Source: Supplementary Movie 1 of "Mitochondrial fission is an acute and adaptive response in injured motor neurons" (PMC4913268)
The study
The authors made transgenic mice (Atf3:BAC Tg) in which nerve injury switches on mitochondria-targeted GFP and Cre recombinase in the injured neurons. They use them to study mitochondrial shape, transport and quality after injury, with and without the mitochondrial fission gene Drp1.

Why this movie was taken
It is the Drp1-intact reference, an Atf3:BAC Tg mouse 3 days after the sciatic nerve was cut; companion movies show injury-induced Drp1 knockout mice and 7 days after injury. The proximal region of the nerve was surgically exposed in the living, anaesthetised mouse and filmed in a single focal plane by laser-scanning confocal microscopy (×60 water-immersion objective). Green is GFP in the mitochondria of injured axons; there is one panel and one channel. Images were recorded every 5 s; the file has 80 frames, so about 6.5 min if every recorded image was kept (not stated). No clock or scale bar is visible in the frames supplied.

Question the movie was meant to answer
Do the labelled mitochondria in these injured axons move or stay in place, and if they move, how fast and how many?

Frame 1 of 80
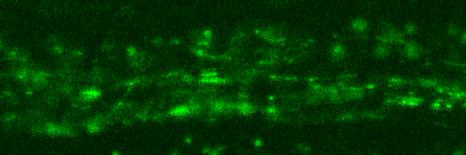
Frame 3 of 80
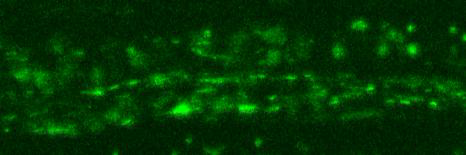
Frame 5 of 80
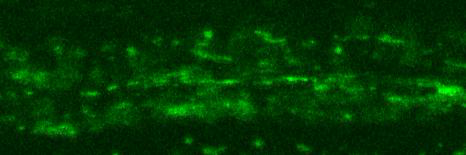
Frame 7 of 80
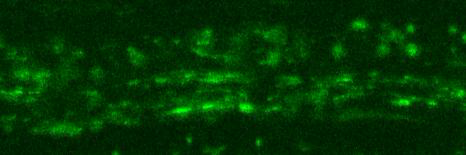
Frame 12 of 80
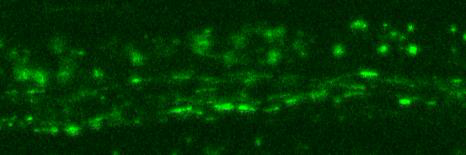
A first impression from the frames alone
Traffic is almost entirely one-way. Seen: many bodies run right throughout, in several rows, with one convincing leftward run. The notes' linking gave 28 rightward tracks of 20 s or more against about two after shuffling. Established: healthy axons generally carry mitochondria in both directions. Inference: injured axons may send mitochondria mainly toward the stump at this stage, with return traffic suppressed or still unlabelled. The label itself may bias this, because the reporter switches on only after injury and new mitochondria come from the cell body, so returning ones may be underlabelled at 3 days.

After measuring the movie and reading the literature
Labelled mitochondria mostly travel one way
In one nerve filmed three days after it was cut, all seven longest well-tracked runs of glowing mitochondria went the same way, probably away from the cell body, but the glow marks only mitochondria labelled after injury, so dim or unlabelled return traffic could be missed.

Whether injury suppresses return traffic cannot be tested here: it needs an uninjured direction ratio, a label independent of injury, or photoconversion at the stump, and none is available.

What is seen is narrower. In one field, three days after transection, trackable green mitochondria travel predominantly one way. Seven of seven runs of eight or more detections go right, where shuffled frames give about one each way; of 17 runs of seven or more, 14 go right and the three leftward equal chance. Lagged correlation finds a strong rightward component (0.058±0.004) and no leftward one (0.001±0.003), in five of five row bands. Frame drift is small. Sixteen of 20 synthetic leftward runs were recovered, but they were as bright as well-tracked bodies, so dim returns are untested.

Other measurements count against strictly one-way traffic. Counting spot pairs equally gives a leftward excess above zero, L/R 0.23 to 0.26 for bright spots, with upper limits near 0.35 and up to 0.49 when dimmer spots are admitted; it is largest in the first quarter. I did not establish its cause. 'Predominantly' is safe; 'almost entirely' holds only for long, bright runs.

The bias repeats in two of three companions: 13 of 14 long runs in the three-day Drp1 knockout and 14 of 15 in the seven-day Drp1-intact nerve. Both also carry a small leftward signal and one long leftward run. The seven-day knockout is mostly stationary and undecided.

Figure 5B marks rightward as anterograde and Figure 5C plots anterograde velocity alone; that the movies share this orientation is inferred. I found no retrograde rate or direction ratio. The reporter is made after injury in the cell body, and Figure 2 shows unlabelled older mitochondria at 36 hours, so returning ones may be dark at three days. By seven days nearly all are labelled and more crowded, yet the one intact movie still runs mainly right. I infer that real outward delivery contributes alongside label bias; fission could also explain the crowding.

Outward imbalance is known in kind. The nearest paper I opened reports that 50 Hz firing in uninjured mouse saphenous nerve selectively raises anterograde mitochondrial traffic. Regenerating PTEN/SOCS3-deleted neurons in culture also show an anterograde skew, and uninjured sciatic axons show traces both ways, without a ratio I could obtain. What is left as new is only the direction count in these movies.

I rate it real but modest: one field per condition, expected from the reporter and the paper's anterograde framing, with return flux an open question.

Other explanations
1. Label bias alone (about 20%). For: soma-derived injury reporter, unlabelled older pool. Against: bias in Movie 3 with labelling near saturation. Untested at 3 d.
2. Injury actively suppresses retrograde transport (about 15%; may coexist with the main explanation). For: leftward runs at chance in Movie 1. Against: no baseline; pair counts allow some returns.
3. Missed returns, dim, small or fast (about 25% that they form a substantial share; may coexist). For: leftward pair excess 1.05-1.19 per frame in Movie 1 and above zero in Movies 2 and 3; power for dim bodies untested. Against: bright leftward injections recovered; no correlation peak leftward out to 150 px in Movie 1.
4. Drift, shear or aliasing (under 2%). Against: x drift 0.4 px or less, static bodies stay put, displacement grows with lag in Movie 2 (17 then 34 px), shuffling abolishes asymmetry.
5. Choice of fields with clear anterograde runs. Cannot be tested: one field per condition.

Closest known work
Nearest: PMC3876979 (opened). Same: outward imbalance of mitochondrial traffic in mouse peripheral nerve in vivo, with higher speed (0.30 to 0.7 µm/s). Differs: caused by 50 Hz firing in uninjured saphenous nerve, dye-labelled.
PMC4913268 (source, opened): same movies, anterograde velocity, soma origin assumed; no direction ratio found.
PMC5604968 (passages opened): PTEN/SOCS3-deleted CNS neurons in culture, more mitochondrial movement, largely anterograde.
PMC11464114 (passages opened): uninjured sciatic axons in MitoMice with traces both ways; I did not obtain a ratio.
PMC12588706 (opened by keyword): increased mitochondrial influx into axons; no direction ratio in the passages returned.
Seen in search only: PMC7116510, PMC7896009.
Left as new: only the count of leftward against rightward labelled runs in these movies, which the source does not give as far as I found.

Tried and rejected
Loose linking: leftward tracks no more than shuffles, and the two longest leftward tracks in Movie 1 are nearly static bodies. Slow leftward candidates in Movie 3 look like jitter of stationary bodies (|dx| 5-11 px, L/R 0.70-0.87 at k3-k8), not proven. Explaining away the leftward pair excess by convoys or focus jumps was not tested and is not relied on. Label lag as sole cause is weakened, not excluded, by Movie 3. The earlier wording that the bias 'does not depend on fission' is dropped: one knockout movie at 3 d shows it and one at 7 d is undecided. Pixel scale is not given, so speeds stay in pixels (median about 15-17 px per frame).

